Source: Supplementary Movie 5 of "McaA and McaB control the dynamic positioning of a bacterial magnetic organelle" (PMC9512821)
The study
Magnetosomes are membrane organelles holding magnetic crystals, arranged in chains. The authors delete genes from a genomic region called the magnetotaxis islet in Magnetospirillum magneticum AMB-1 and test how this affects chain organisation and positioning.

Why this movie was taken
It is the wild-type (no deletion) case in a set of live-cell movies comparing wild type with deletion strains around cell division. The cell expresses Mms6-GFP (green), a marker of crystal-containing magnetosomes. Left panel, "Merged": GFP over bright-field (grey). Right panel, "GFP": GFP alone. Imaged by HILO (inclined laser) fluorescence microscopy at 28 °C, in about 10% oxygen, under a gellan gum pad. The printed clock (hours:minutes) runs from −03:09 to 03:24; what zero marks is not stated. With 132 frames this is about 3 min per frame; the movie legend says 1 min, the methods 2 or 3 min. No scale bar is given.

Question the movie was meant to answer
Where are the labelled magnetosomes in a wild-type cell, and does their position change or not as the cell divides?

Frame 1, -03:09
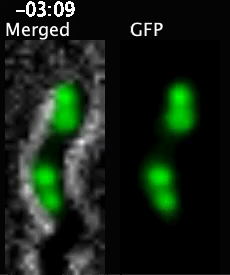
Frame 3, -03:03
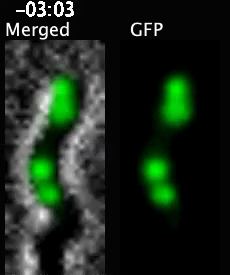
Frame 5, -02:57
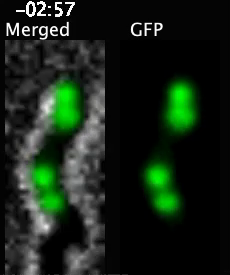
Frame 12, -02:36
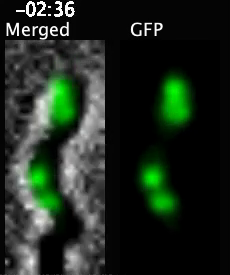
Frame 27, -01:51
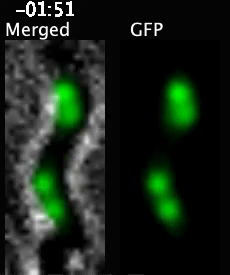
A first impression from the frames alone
The later division site lies in a gap between crystal-bearing subgroups that is already there three hours earlier. In the frames, the stretch that narrows from about -00:48 and hinges at 00:03-00:06 has almost no Mms6-GFP from frame 1 onward. Neither group has to be cut, merged or moved to give one group per daughter. My notes record that in the companion deletion movies one labelled block is itself split at division. Inference: fragmented wild-type organisation may pre-partition the chain, so the septum avoids pulling apart magnetically attracted crystals. Alternatively, the gap could simply have been inherited, with the septum falling there by chance. Empty magnetosomes may fill the gap but are invisible here. One cell cannot show a rule.

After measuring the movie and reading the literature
Cell divides in a long-standing gap between magnets
In the one normal magnetic bacterium filmed, two clusters of magnet-bearing compartments were already apart three hours before division and the cell pinched in the dim stretch between them, but one cell cannot show whether the division site is guided by that gap.

Whether the wild-type septum is guided by a crystal gap cannot be tested here: there is one wild-type division, no septum marker, and no full cell cycle. What can be tested is whether the gap was there first.

It was, in 1 of 1 wild-type cell and 65 of 65 frames before the hinge. Between two Mms6-GFP groups the signal is about 3% of peak at the start and falls to the display floor before division. That floor comes from auto contrast, so it is not zero protein. The bright-field body keeps a width of about 24 px until about frame 45, then narrows to 20 and 18 px, and the cell hinges between frames 65 and 66. Once narrowing is visible the waist lies at 0.50±0.05 of the distance between groups and the GFP minimum at 0.47-0.48. Neither group is cut, and the upper keeps 52-55% of the GFP. The spacing is not strictly static: the gap is wider before the hinge than at the start, with a dip between, and growth and bending cannot be told apart.

In 3 of 3 short deletion movies (∆MIS, ∆mcaA, ∆mcaB) one block lies at the later division site and is split; at least one block in the long ∆mcaA movie also splits. This contrast is weaker than it looks. Mutant blocks are 14-35% saturated, which can hide shallow dips, and the valley measure has a floor near 0.5. The long ∆mcaB cell had a shallow dip (0.65-0.70) near its later hinge about 40 frames earlier. So a pre-existing dip is not shown to be special to wild type; a deep, empty gap was seen only in the wild-type cell.

The best explanation is ordinary: nearly static sub-chains lie on either side of midcell, and the septum passes between them. Chance is a serious rival, because about 40% of the span between the outer group ends is dim. Cause and energy saving are untested. Empty magnetosomes probably occupy such gaps, so the membrane chain may still be cut.

Fig. 8a of the source plots this cell as two bands straddling division, and the text proposes equal inheritance and lower separation force at the septum. Taoka 2017, the nearest earlier paper, reports static, multiple, evenly segregated chains. What remains is a one-cell measurement of timing and coincidence. FtsZ position against gaps in many cells, compared with randomised gaps, would decide. I score it low.

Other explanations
Rival 1, chance inheritance of a gap at midcell (about 20%). For: 36-42% of the span between outer group ends is below 100 of 255 and 7-15% is below 20, so even a randomly placed septum would often miss the bright groups; n = 1. Against: waist and GFP minimum nearly coincide (0.50 and 0.47-0.48), again one event. It is hard to separate from the best explanation, as in both the septum need not sense the gap.
Rival 2, the division machinery or nucleoid cleared the gap early (about 7%). For: filming starts only about 3 h before the hinge, against a 6-10 h doubling time in the same kind of imaging; the gap widens overall. Against: the gap precedes visible narrowing (about frame 46) by over 2 h.
Rival 3, display artefact (about 3%). For: auto contrast clips dim haze. Against: groups reach 200-255 while the gap is at most about 5-7% in 65 of 65 frames, unsaturated.

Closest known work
PMC9512821 (source, opened): same cell, same two bands, same functional proposal; does not state that the septum falls in a gap visible three hours earlier.
PMC5550748 (Taoka 2017, opened by passages, figures not viewed): nearest earlier paper. Wild-type AMB-1 magnetosomes stay static through growth, division and afterwards, form separated multiple chains, and segregate evenly (n = 20). It uses MamC/MamI-GFP; the passages read do not relate septum to gaps.
PMC5059902 (MSR-1, opened by passages): opposite arrangement, one chain across the division site that is cleaved.
PMC13170167 (2026, opened by passages): gaps between AMB-1 crystal sub-chains hold empty magnetosomes; searched passages give no septum measurement.
Left as new: only the measurement, in one cell, that the Mms6 gap precedes the waist by over 2 h and that the two coincide.

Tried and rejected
Display clipping as the whole cause of the gap: rejected. Duplicate frames: none. Mutants as a clean negative: weakened, because their blocks are partly saturated, my valley measure has a floor near 0.5, 1 of 15 ∆mcaA pre-division frames fell below 0.45, and the long ∆mcaB cell had a dip near its later hinge. Steady widening of the gap: linear fit 2.4±0.5 px/h, but it rises, falls and rises, so bending is not excluded. Width after frame 65 not used, since the straight axis leaves the bent body. Searches for septum or FtsZ position against gaps gave nothing closer.

